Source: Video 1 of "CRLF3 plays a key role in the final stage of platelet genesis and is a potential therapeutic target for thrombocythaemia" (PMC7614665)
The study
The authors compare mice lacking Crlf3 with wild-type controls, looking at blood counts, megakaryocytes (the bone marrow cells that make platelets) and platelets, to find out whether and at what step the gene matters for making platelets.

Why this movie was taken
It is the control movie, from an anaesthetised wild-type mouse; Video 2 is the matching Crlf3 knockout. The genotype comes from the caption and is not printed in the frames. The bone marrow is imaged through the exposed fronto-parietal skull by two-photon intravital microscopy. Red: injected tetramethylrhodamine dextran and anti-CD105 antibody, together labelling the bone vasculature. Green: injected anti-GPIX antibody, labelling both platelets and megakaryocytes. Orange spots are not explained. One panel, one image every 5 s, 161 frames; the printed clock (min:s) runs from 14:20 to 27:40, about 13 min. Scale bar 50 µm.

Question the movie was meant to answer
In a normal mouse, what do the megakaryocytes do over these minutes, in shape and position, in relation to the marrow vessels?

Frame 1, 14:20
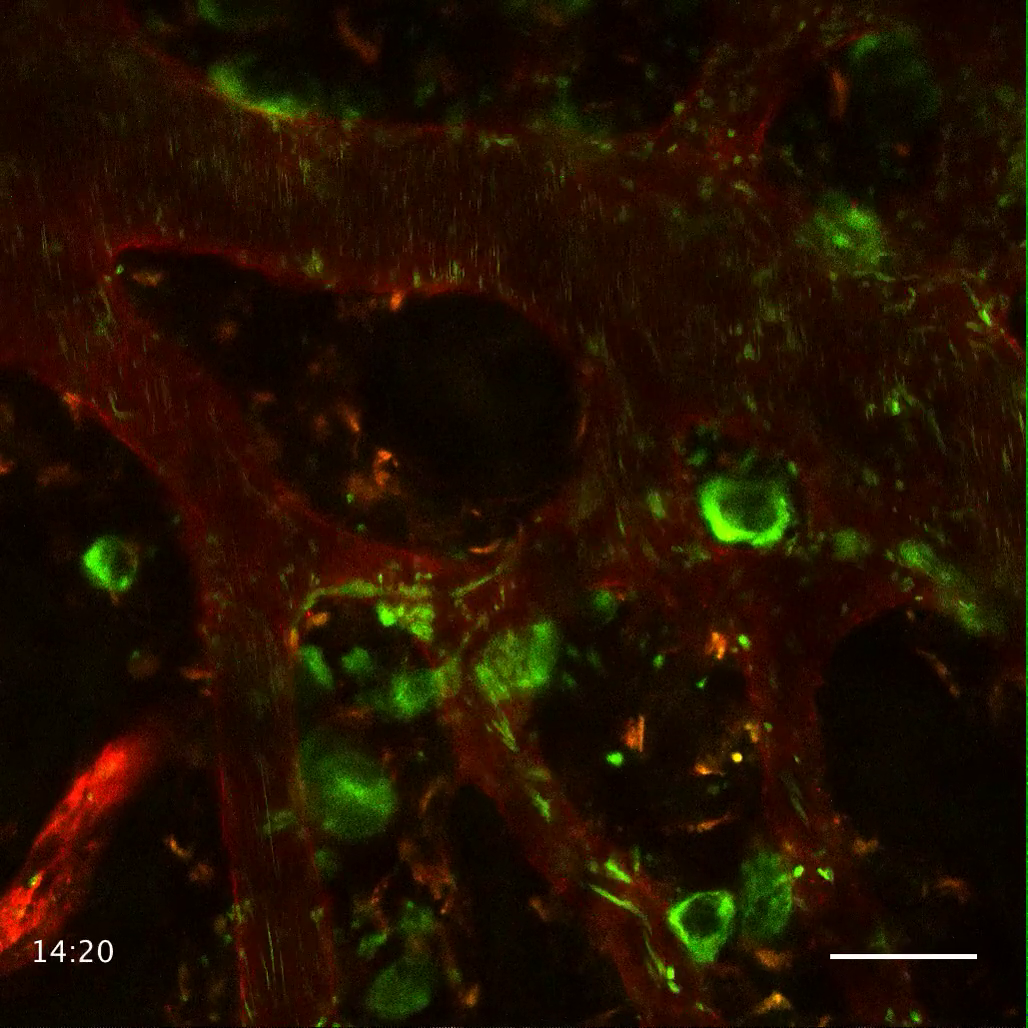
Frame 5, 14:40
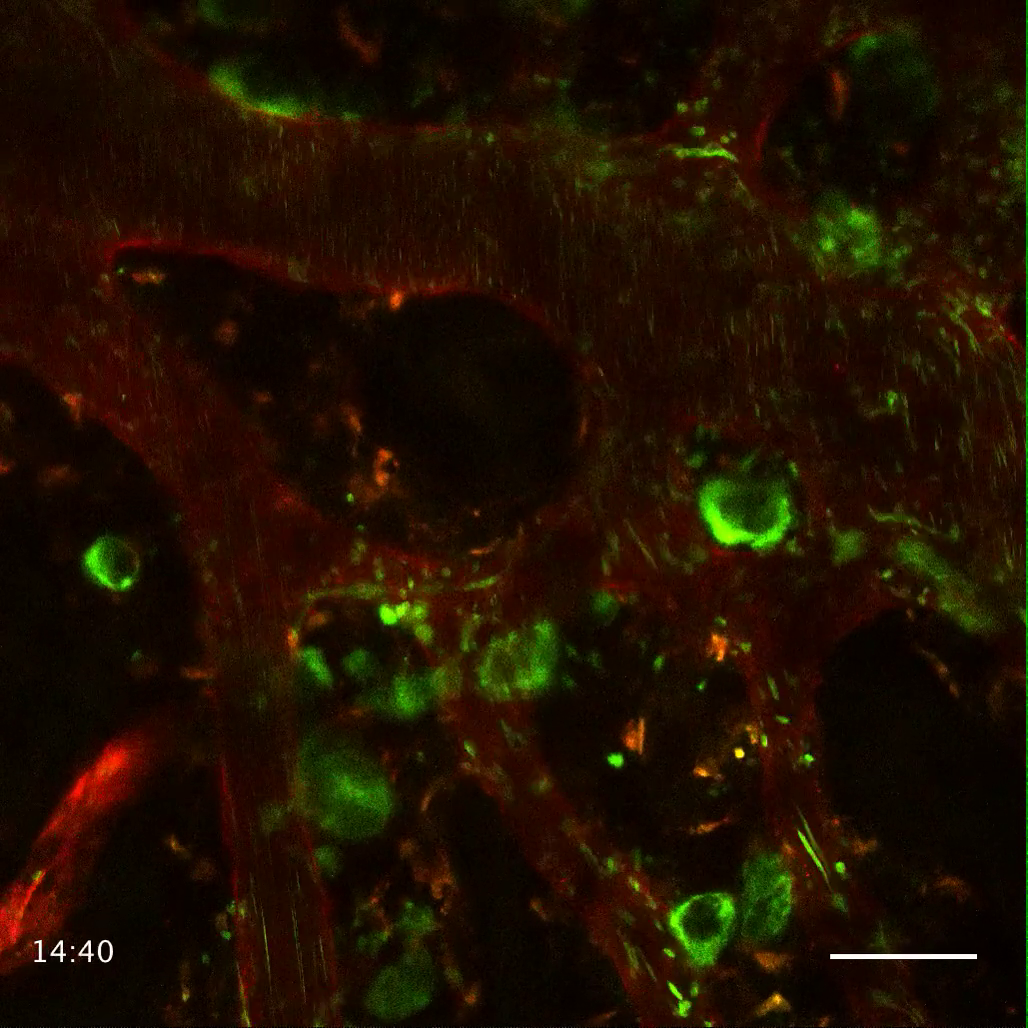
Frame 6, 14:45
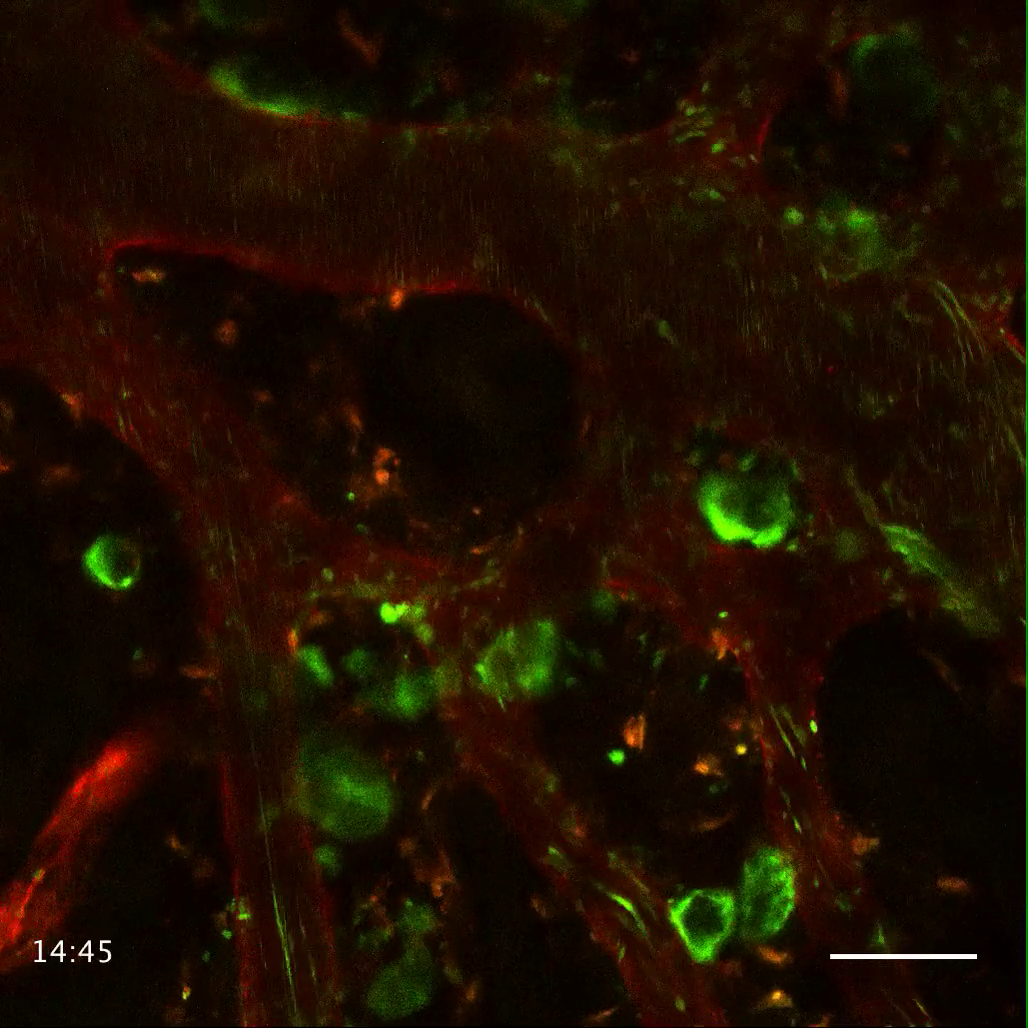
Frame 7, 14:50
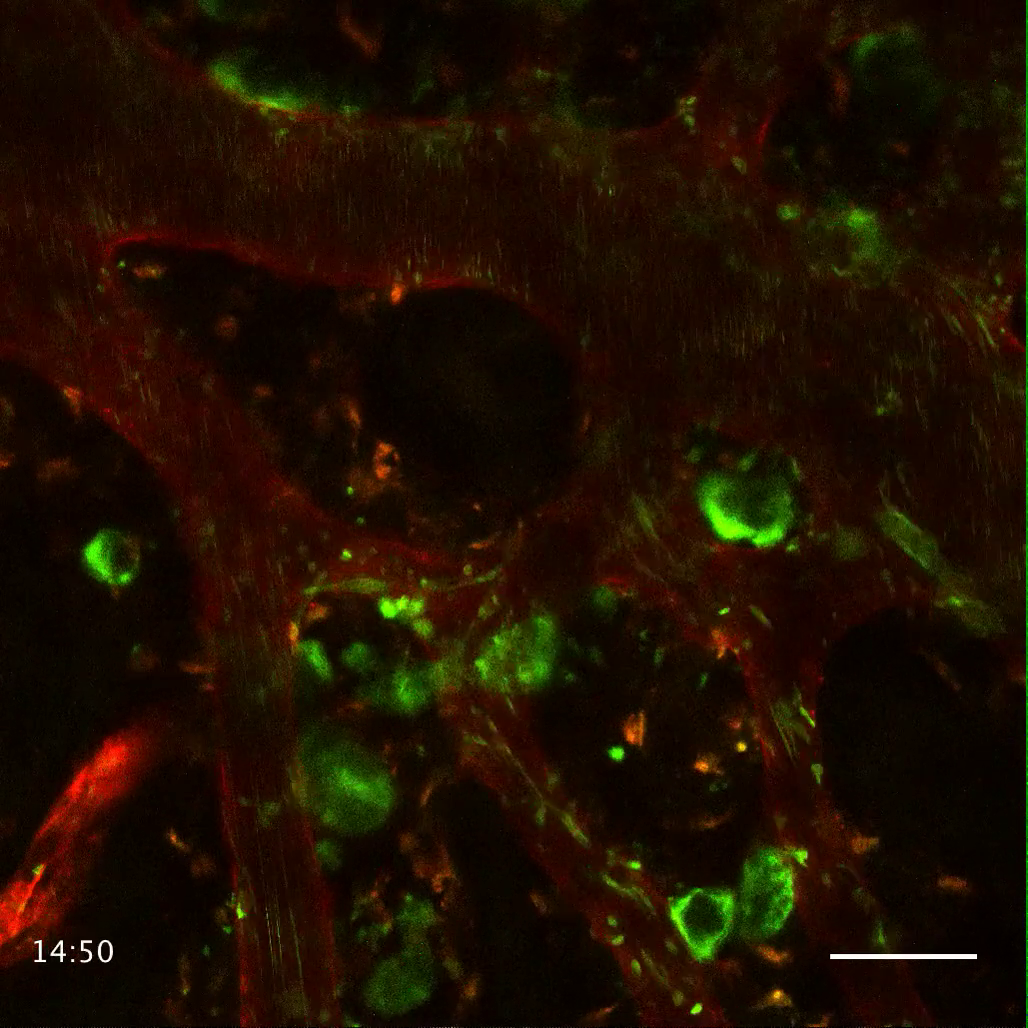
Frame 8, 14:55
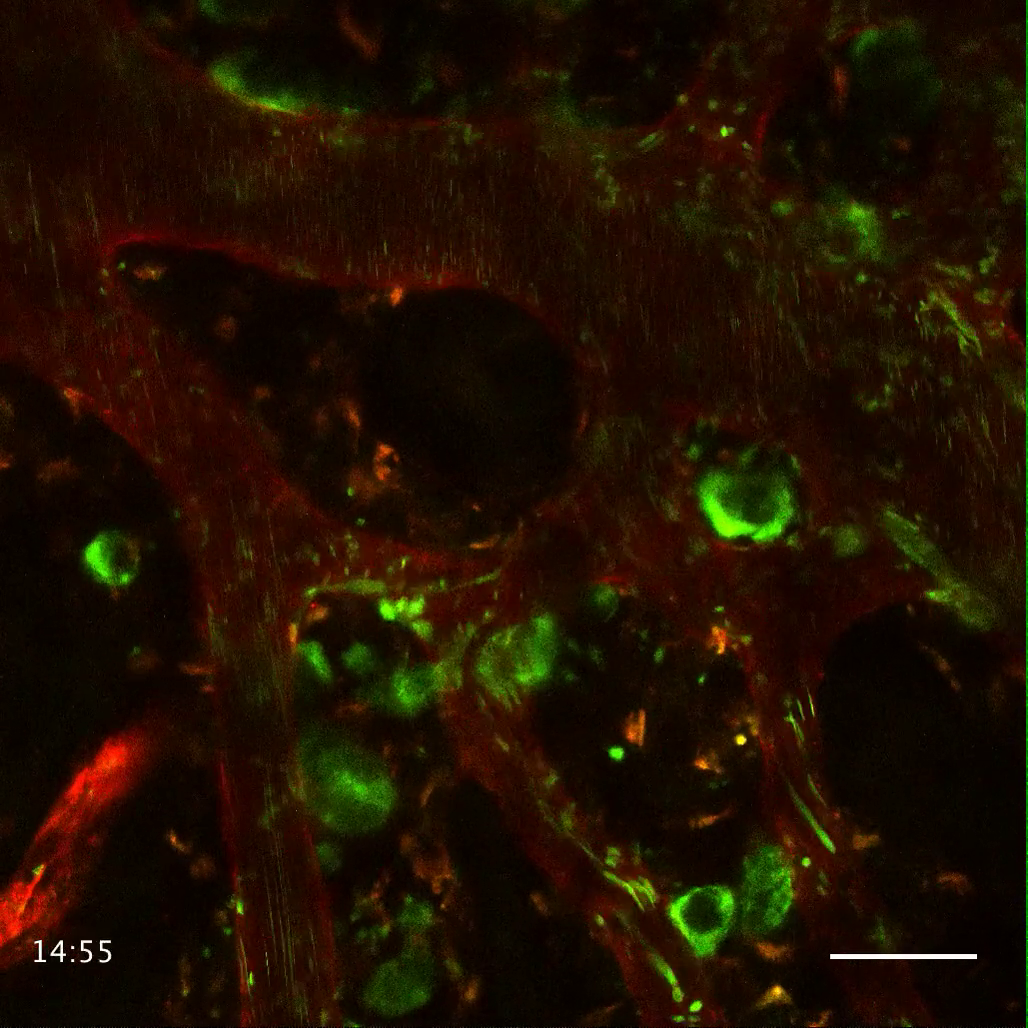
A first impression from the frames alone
One wall site extends into the blood twice in 13 min, with about 8 min of quiet between. A thick protrusion stays joined to the patch until 15:50-15:55 and is separate by 16:00. From 24:30 the same patch puts out another lobe that thins to a shaft with a swollen tip and follows the same route. No other large cell in the field does this. Inference: one megakaryocyte may release platelet material in repeated episodes rather than being used up at once, which would make the interval between episodes measurable and comparable with the knockout. The parent cell body is not resolved, so a sticky wall site that catches passing material remains possible.

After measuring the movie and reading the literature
One vessel-wall site extends platelet material twice
In living mouse bone marrow, one spot on a vessel wall appears to let go of a large piece of platelet-forming material and, after more than eight quiet minutes, pushes out another along the same path, although the cell behind it is not seen and the second piece has not clearly come off when the movie ends.

What fails or cannot be tested comes first. No cell body or volume is resolved, so 'one megakaryocyte' is untested. The reader's own refuting observation, upstream material reaching the site before an extension, is partly met for the second episode and cannot be checked for the first.

The observation itself holds: two thick extensions and one apparent separation at one wall site, in one of two movies. A GPIX-positive lobe, already out in frame 1, stays joined to a hazy patch for 20 frames, stretches at 16:00 and is separated by a gap at 16:05-16:10. A body that is probably the same one then slides along the next island. A hidden thread is possible, because the tip moves at a few µm/s and dwells for frames 25-28. No thick lobe is present for 8.3-8.9 min, though thin strands appear. From 24:25-25:00 the patch grows a second lobe, later a thin shaft with a swollen tip on the same route. Measured length goes from about 55 µm to 20 µm (the patch alone) to 57 µm; a static blob limits the safe claim to at least 44 µm. The second release is not clearly seen.

Drift is small. A focus or brightness step at 18:50 dims the patch by 24%, more than other regions, with its pattern unchanged; the first lobe had gone 33 frames earlier.

Against the one-cell reading: a similar club crosses the lumen from beyond the right edge at 24:00-24:45; at 24:10-24:20 bright material enters from that edge and touches the patch, the strongest edge signal of the movie; the patch core then brightens by about half, and did not dim after the first separation. For it: earlier edge peaks at frames 38-40 and 107 gave no lobe, the patch stayed in place, and the second lobe grew gradually. I put successive protrusions from one wall-anchored megakaryocyte at about 50%.

The knockout movie shows no such event by eye (0 of 1), but its vessels and focus differ and the detector failed its control, so nothing follows about genotype.

The source paper reports long protrusions in both genotypes and no timing in the passages read (Figure 2). The nearest opened paper describes large, multiple, retracting protrusions from single megakaryocytes, and whole cells are consumed over hours. What is left is one example of apparent shedding and regrowth at one exit site. It needs z-stacks over an hour and more sites.

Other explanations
(1) Sticky wall site or upstream material lodging, about 25%. For: a club with a tail enters from the right edge and crosses the lumen at frames 117-126; at frames 119-121 a bright lobe enters from the right edge and touches the patch (edge strip 22-26 against median 15.3, SD 2.7, the highest in the movie), and episode 2 starts within 5-40 s while the patch core brightens. This partly meets the reader's own refutation test. Against: other high edge readings, frames 38-40 and 107, are not followed by a thick lobe; the bright edge material is gone by frame 122; the lobe elongates gradually.
(2) Two neighbouring cells, or two arms of one largely off-field cell, about 18%. For: parent unresolved; PMC6211653 shows several protrusions from one cell. Against: same base and route.
(3) Focus artefact, or one lobe or tethered thread swinging out of plane and back, about 7%. For: single plane; slow, dwelling tip after the apparent separation; the patch loses more signal than other regions at frame 55. Against: the lobe is displaced downstream past its former length, and was gone 33 frames before that step.

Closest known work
Nearest: PMC6211653 (passages opened), intravital and electron microscopy of mouse marrow: large protrusions rather than fine extensions; one cell with two extensions that protrude and retract independently over a 20-min movie; several large protrusions per cell. Same: thick protrusions, more than one per cell, minute-scale dynamics. Different: simultaneous and retracting. Left as new: one example of an apparent separation followed by regrowth at the same wall site after 8.3-8.9 min.
PMC11254756 (passages opened): platelet-producing megakaryocytes lose volume and vanish within hours, irreversibly; compatible with several episodes within those hours, so it weakens 'repeated versus used up'.
PMC10572188 (passages opened): fetal release by buds and proplatelets; different age and tissue; no interval at one site in the passages read.
PMC8063926, PMC5481742 and PMC5527048: search abstracts only. Junt et al. 2007, cited in PMC6211653, not opened, so an earlier report there is not excluded.

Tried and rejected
Automatic large-body detector: first run gave no output; second flagged 2,436 objects in the control movie, mostly not the lobes, so it does not discriminate and supports no count. First kymograph crosses the bright megakaryocyte and static blobs; used only as a lead to the edge event and the frame-55 step. Control strip also crosses static green objects, so its 97.5th percentile (70) was unusable; fixed thresholds of 28 and 24 gave similar lengths. 'No other large cell does this' was narrowed: a similar club crosses the lumen from an unseen source. My earlier statement that the patch hardly brightens after the upstream contact was wrong and is corrected here.

